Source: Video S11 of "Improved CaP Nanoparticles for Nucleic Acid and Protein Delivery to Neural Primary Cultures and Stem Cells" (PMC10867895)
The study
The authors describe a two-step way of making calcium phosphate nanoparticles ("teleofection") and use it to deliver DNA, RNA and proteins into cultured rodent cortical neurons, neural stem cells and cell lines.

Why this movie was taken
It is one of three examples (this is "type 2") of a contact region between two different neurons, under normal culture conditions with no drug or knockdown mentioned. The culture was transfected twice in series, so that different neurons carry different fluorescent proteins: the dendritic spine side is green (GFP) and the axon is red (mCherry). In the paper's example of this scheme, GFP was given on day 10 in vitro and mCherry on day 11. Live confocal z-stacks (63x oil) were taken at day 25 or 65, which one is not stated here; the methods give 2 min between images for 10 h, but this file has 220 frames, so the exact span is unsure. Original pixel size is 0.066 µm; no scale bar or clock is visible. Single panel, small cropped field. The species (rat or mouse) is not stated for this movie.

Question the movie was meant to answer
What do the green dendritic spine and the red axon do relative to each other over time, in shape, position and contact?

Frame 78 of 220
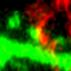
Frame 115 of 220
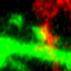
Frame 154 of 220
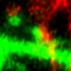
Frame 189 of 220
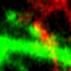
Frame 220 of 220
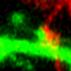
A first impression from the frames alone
The forked visitor may carry both fluorescent labels, so it may not be a simple mCherry axon tip. Seen: in frames 157, 182, 188, 189, 194 and 201 the visitor has a mixed mCherry-plus-GFP signal, including parts lying beside the GFP head (188-194). The large mCherry mass is purer in the same frames. No link to the axon is visible, and the visitor moves around the head before it is last clear near frame 211. Inference: it could be a fragment or vesicle cluster holding both proteins, a glial process that has taken up material from both neurons, a neuron that took up both plasmids in the serial transfection, or autofluorescent or nanoparticle debris. A plain axon tip lying over dim GFP haze remains possible. Known from other work: microglia and astrocytes can take up neuronal material, but nothing here identifies the cell.

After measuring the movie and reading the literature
Small roaming speck shows green with its red
In one movie a red object about a micrometre or less across hovers beside a green spine head and shows, on average, about twice the extra green that the nearby red axon shows; it may be a process of a neuron that took up both dyes, or debris, or an axon tip overlapped by green, and nothing shows that material passed between cells.

In this culture some neurons were given GFP and others, later, mCherry. A green protrusion stands to the left of the filmed spine-axon contact. At frame 151 a faint red object appears at its tip and hovers above, then to the right of, the head until about frame 208. It is about a micrometre or less across and was not there earlier. This is one object in one movie; 0 of 2 sister movies showed another.

The first reader suspected both labels. The check most dangerous to that idea, a matched comparison with the axon mass when it lies equally close to the green head, came out partly against it: the mass has 7.8 units of extra green there, the visitor 16.8. The visitor exceeds the mass's 95th percentile in 26 of 50 frames and is no greener than the mass average in 12 of 50. So overlap or local mixing near green structures is real and accounts for part of the signal. Red axons in the type 3 movie also carry some green, though the type 1 axon does not.

Still, the object's green beats visitor-free placebo positions in 45 of 52 frames, including 24 of the 30 frames where it is separate from the mass. The green climbs from outline to core and its excess does not fall with distance from the head. Leak plus simulated compression gives about 13 units against 27 observed. Against a single fixed object colour, the green share varies and rises with time, and most single-frame shape tests are not significant. I put some intrinsic green at about 70%.

What it is remains untested. The source paper reports that about a tenth of transfected neurons carry both proteins, and its supplement shows forked growth cones and stalked boutons in single-label cells, so a fine process of a double-labelled neuron is the leading candidate (about 35%). An ordinary red axon tip overlapped by green is close behind (about 30%), then debris or autofluorescence (about 22%), for which loose red specks in the overview are suggestive. A glial process is possible but has no marker; labelled microglia elsewhere made brief contacts and did not take spine material.

No figure opened, including Fig. 4 named in the legend, shows the visitor. Raw z-stacks of the wider field, an emission spectrum and glial staining would decide; none can be run here.

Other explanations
1) Plain mCherry axon tip or lobe, with green from spine fingers or projection overlap, about 30% (raised after). For: the axon mass itself shows 7.8 units extra near the head, and 12 of 50 visitor frames are no greener; type 3 axons show extra green; the head sends out fingers (frames 33, 63); from 187 on the object mostly abuts the mass. Against: 26 of 50 frames exceed the mass 95th percentile; excess does not fall with distance and is broad, not a bright thread.
2) Autofluorescent or lysosomal debris, shed fragment or labelled particle, about 22%. For: dim in both channels, often detached; loose red puncta in Fig. 3D. Against: stays by one head for about 58 frames; Fig. 3D puncta look mainly red. Untested spectrally.
3) Glial process with neuronal material, about 8%. For: roaming contact with a spine. Against: no glial marker; in PMC5964317 contacts were brief and spine material was not taken.
4) Wholly leak, compression or display, about 5%: the simulations and placebo fall short, but the original codec settings are unknown.

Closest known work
PMC10867895 (source, opened) is nearest: same culture scheme and about 10% double-positive neurons. Left as new: only this one undescribed two-colour object.
PMC5964317 (opened): microglia contact spines, induce head filopodia and trogocytose presynaptic material; differs: labelled microglia in slices, contacts about 4 min, no spine uptake.
PMC9895827 (opened, review): spinules may be trans-endocytosed by axons or astrocytes; differs: finer structures, no roaming object.
PMC3197663 (opened, one methods passage; abstract): live GFP dendrites with VAMP2-DsRed boutons; differs: multisynaptic boutons, no two-colour object in what I read.
PMC10548173 (opened): microglial engulfment of spines after amyloid-beta; differs: challenge and markers.
PMC8373867 (not opened, abstract): EGFP transfer from astrocytes to neurons; differs: in vivo, other cell pair.

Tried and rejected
Haze alone: insufficient in 45 of 52 frames. Leak and JPEG: insufficient in simulation. My earlier claim of about five times the mass's green/red: withdrawn; it compared with mass far from green, and the matched control gives about twofold. Constant colour ratio: not found. Green transfer from the head: head integrated green falls (19.2k to 12.2k), but bleaching is not separated, so no claim. Link to the axon: undecidable in most frames from 187 on.

